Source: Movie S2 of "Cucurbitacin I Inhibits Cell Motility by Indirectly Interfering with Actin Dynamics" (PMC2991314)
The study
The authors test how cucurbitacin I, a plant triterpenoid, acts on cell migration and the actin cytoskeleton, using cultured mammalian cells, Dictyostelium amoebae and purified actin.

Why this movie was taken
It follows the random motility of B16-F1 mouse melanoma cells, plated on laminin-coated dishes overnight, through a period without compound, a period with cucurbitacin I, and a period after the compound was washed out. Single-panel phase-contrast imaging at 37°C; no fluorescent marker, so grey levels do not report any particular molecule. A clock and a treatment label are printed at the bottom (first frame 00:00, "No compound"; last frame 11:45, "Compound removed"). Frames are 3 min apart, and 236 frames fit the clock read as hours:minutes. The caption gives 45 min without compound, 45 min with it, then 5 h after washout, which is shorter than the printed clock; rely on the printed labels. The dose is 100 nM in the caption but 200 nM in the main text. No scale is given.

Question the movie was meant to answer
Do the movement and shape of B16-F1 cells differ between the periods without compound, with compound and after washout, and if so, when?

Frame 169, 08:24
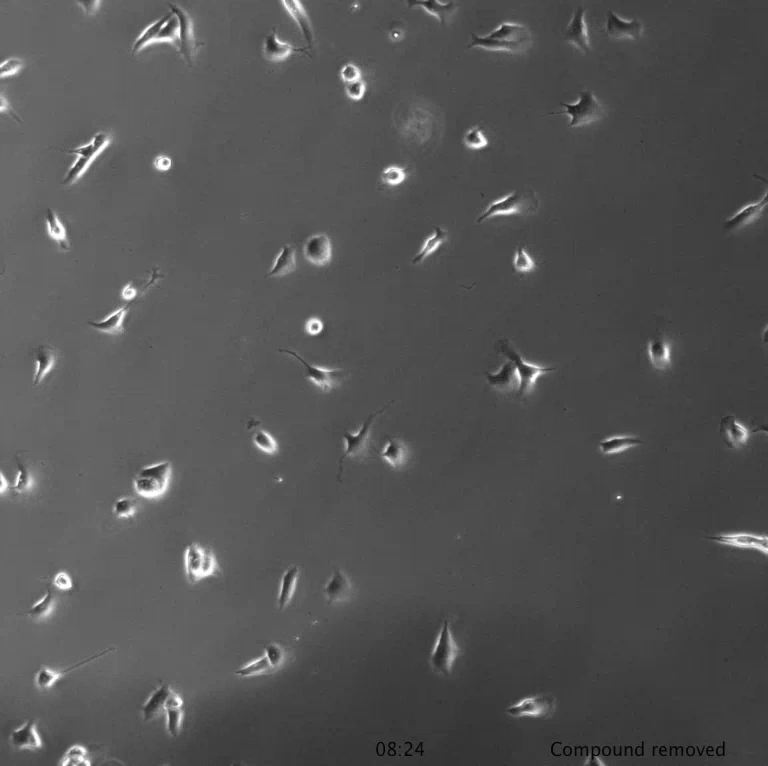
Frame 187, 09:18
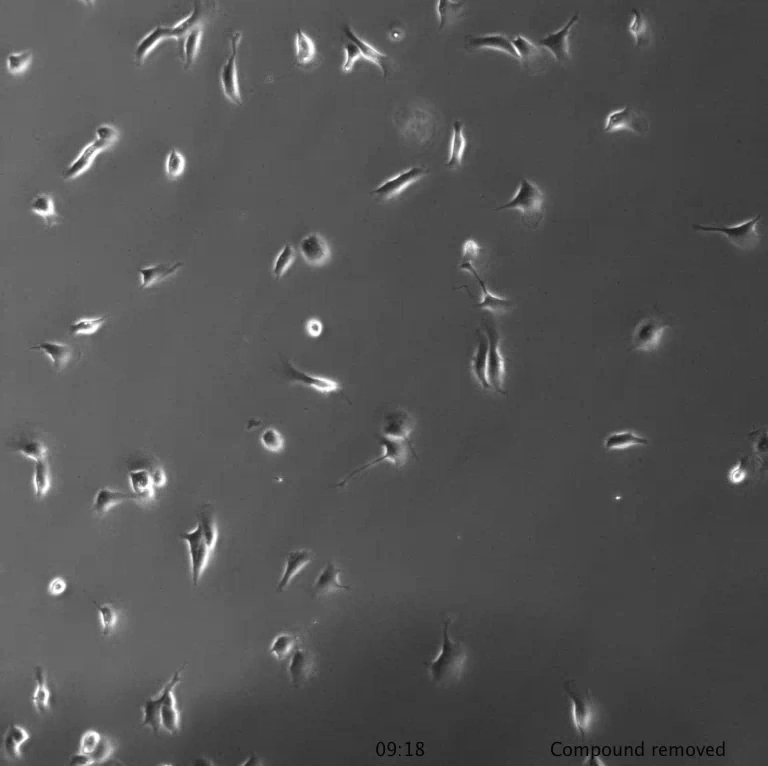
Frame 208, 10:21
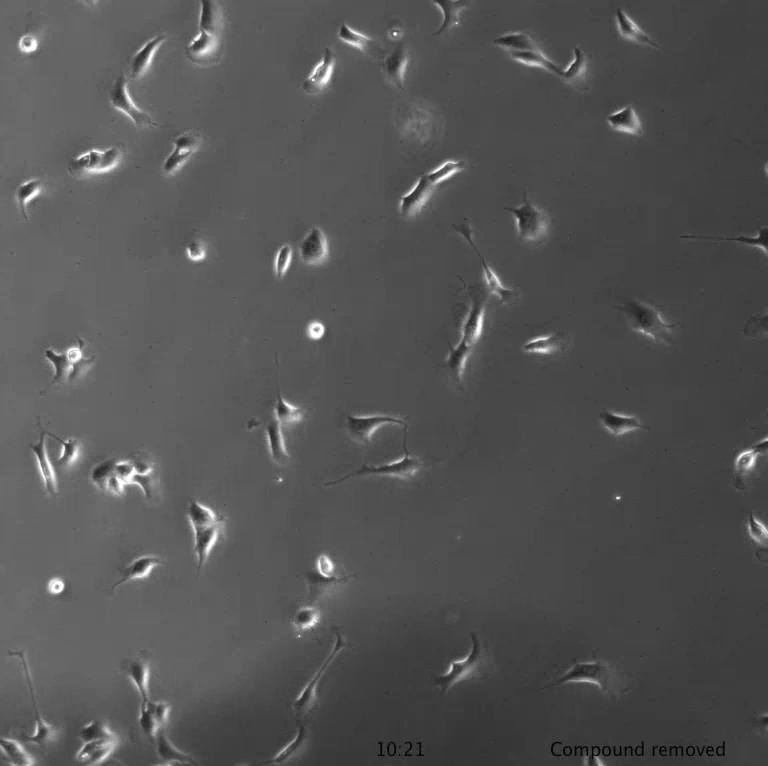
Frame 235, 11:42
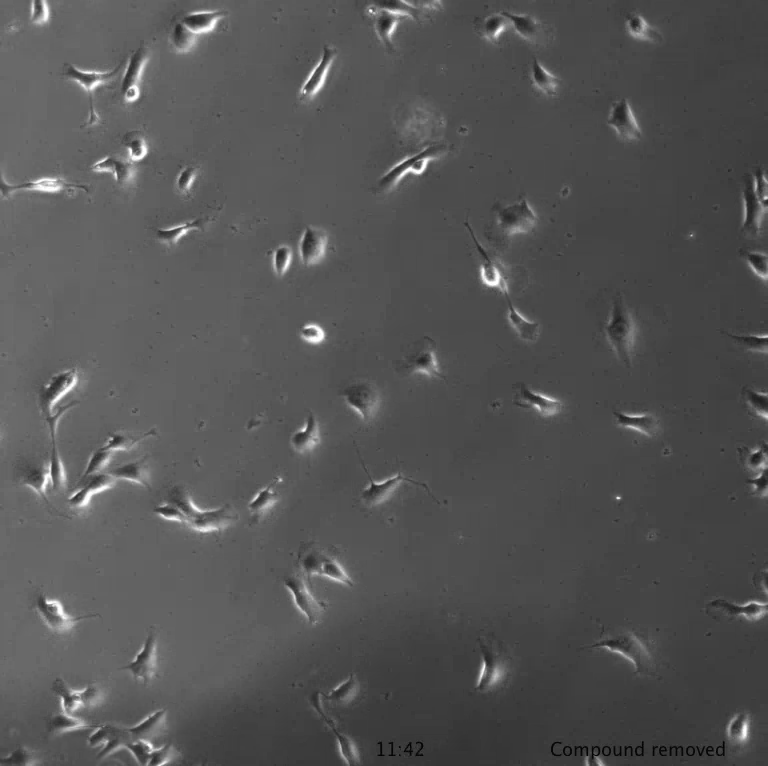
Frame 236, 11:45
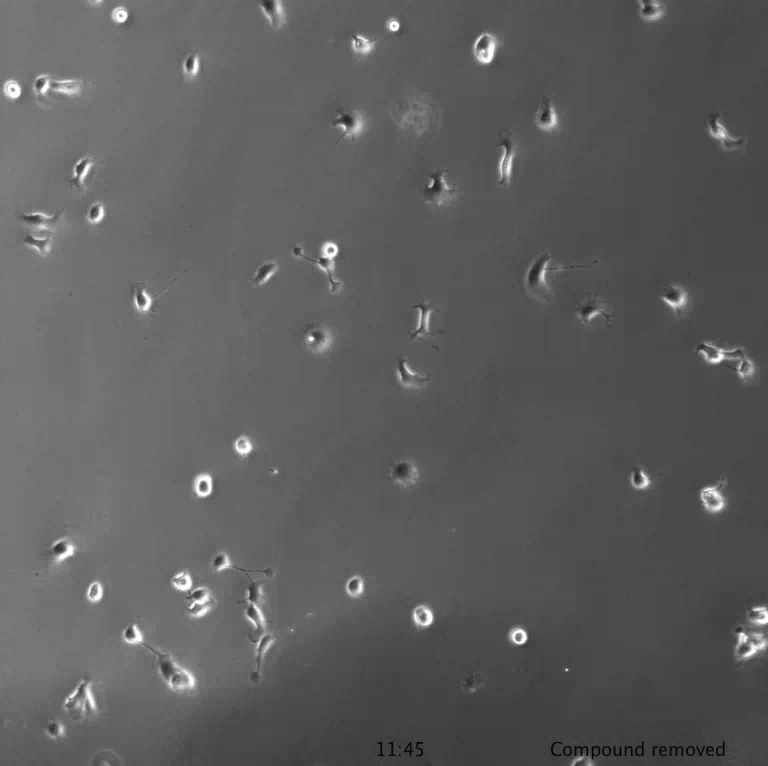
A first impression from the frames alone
The final frame, labelled 11:45 and compound removed, is an untreated image that belongs between 00:51 and 00:54. Seen: nearly every cell, arm and fibre at 11:45 has a counterpart at 00:51 and 00:54, with intermediate shapes. The clump that arrived with the compound is absent, and the field is not yet shifted. Inference: the frame was misplaced during assembly. This matters because an automatic first-versus-last comparison would report full relapse to the baseline shape. It also shows that real time between 00:51 and 00:54 probably exceeds three minutes, so the delay from drug addition to arrest is not fixed by the clock.

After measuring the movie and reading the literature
Movie's last frame is a misplaced early image
The last picture of this melanoma movie, stamped 11:45 "Compound removed", was really taken just after 00:51, before the drug's arrival shows, so it is a file-assembly mistake and says nothing about how cells recover.

Raw acquisition times are not available, so how the mistake arose and the exact time lost are inferred. Where the picture belongs can be measured.

The movie follows melanoma cells before, during and after cucurbitacin I. By 11:42 the cells are large, spread and in new places. In the next frame, stamped 11:45, they are smaller and sit where they sat about eleven hours earlier.

The first reader called this a misplaced early image, and the pixels agree. When each of frames 2 to 234 was removed and put back where it fitted best, 233 of 233 returned to their true place; frame 236 went between frames 18 and 19. Its correlation with frame 235 is 0.019 and with frame 18 is 0.831. In 26 of 26 comparable tiles it resembles 18 more than 235, and in 42 of 46 it lies between 18 and 19; four tiles do not show this. Cell centres lie a median 2.8 px from frame 18 and 122 px from 235. Close-ups show arms thinning and cell pairs parting in one smooth series through 18, 236 and 19. Frame 236 has frame 18's brightness and field position, both of which change at 19, and lacks the debris seen from 19. It is most simply the last image before the drug. It is neither a copy nor a blend of its neighbours.

The second claim, that more than three minutes passed between 00:51 and 00:54, is likely but weaker. The change from 18 to 236 matches an ordinary three-minute step (0.831 against 0.836), and 236 to 19 comes on top. However, 18 to 19 shows less change than two untreated steps in 29 of 46 tiles, and 236 to 19 less than one step in 31 of 46. Either that interval was short or cells were already slowing; the movie cannot separate these.

In practice, comparing first and last frames would suggest cells return to baseline size (760 px in frame 2, 741 in frame 236), when the three preceding frames give 1134-1216 px. Arrest delays read from this clock are uncertain by at least a few minutes.

None of the five other movies ends with a misplaced frame. The passages read do not mention the error, and no figure opened shows this movie. The paper's conclusions of rapid arrest and gradual recovery do not depend on this frame (inference). It is an ordinary assembly error with no biological interest, useful only to people reusing the file.

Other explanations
1) Real relapse at 11:45: cells would have to jump a median 122 px back to their old spots in 3 min (0 of 39 within 10 px of frame 235); under 0.1%. 2) Duplicate of frame 18 or loop to the start: correlation only 0.83 with 18 and 0.18 with 1; cells have advanced; under 1%. 3) Codec blend of 18 and 19: these differ by about 3 px and in brightness, yet 236 keeps 18's position and brightness, looks sharp and has a blob absent from both; under 1%. 4) Taken just after the drug went in: for, 236 is closer to 19 once registered; against, brightness, field position and missing debris are all pre-addition; about 5%. 5) No extra time between 18 and 19, cells merely moved more in one 3-min step: for, 18 to 19 is less than two full steps; against, 236 supplies a near-full-step intermediate; about 10%.

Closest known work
PMC2991314 (opened in passages): same movie; reports rapid arrest, about an hour before the first cells regain movement, and gradual recovery over the next 5 h; no mention of the frame error. PMC11355451 (opened, word-searched only): corrects position shifts between time-lapse frames; the passages found do not deal with misplaced frames. A search for a correction returned the paper itself and no correction notice for it. What is left as new is only a data-quality note on one file.

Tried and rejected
Dating 236 from cell paths between 18 and 19: 8 usable cells gave fractions -0.05 to 0.98, median 0.63; too scattered to give a time. Reading the gap as a full two steps (about 6 min) was dropped: 29 of 46 tiles change less than over the untreated two-step interval 16-18. The first report's comparison with all untreated two-step values (0.66-0.80) was too generous, because cells were moving faster just before the drug. The best-match test flagged 32 frames in Movie S3; those printed are mostly three or four frames off at about 0.95 and one is the black frame; the full list was not checked. A first-versus-last comparison would show a baseline cell area, but pixel correlation of 236 with frame 1 is only 0.18.

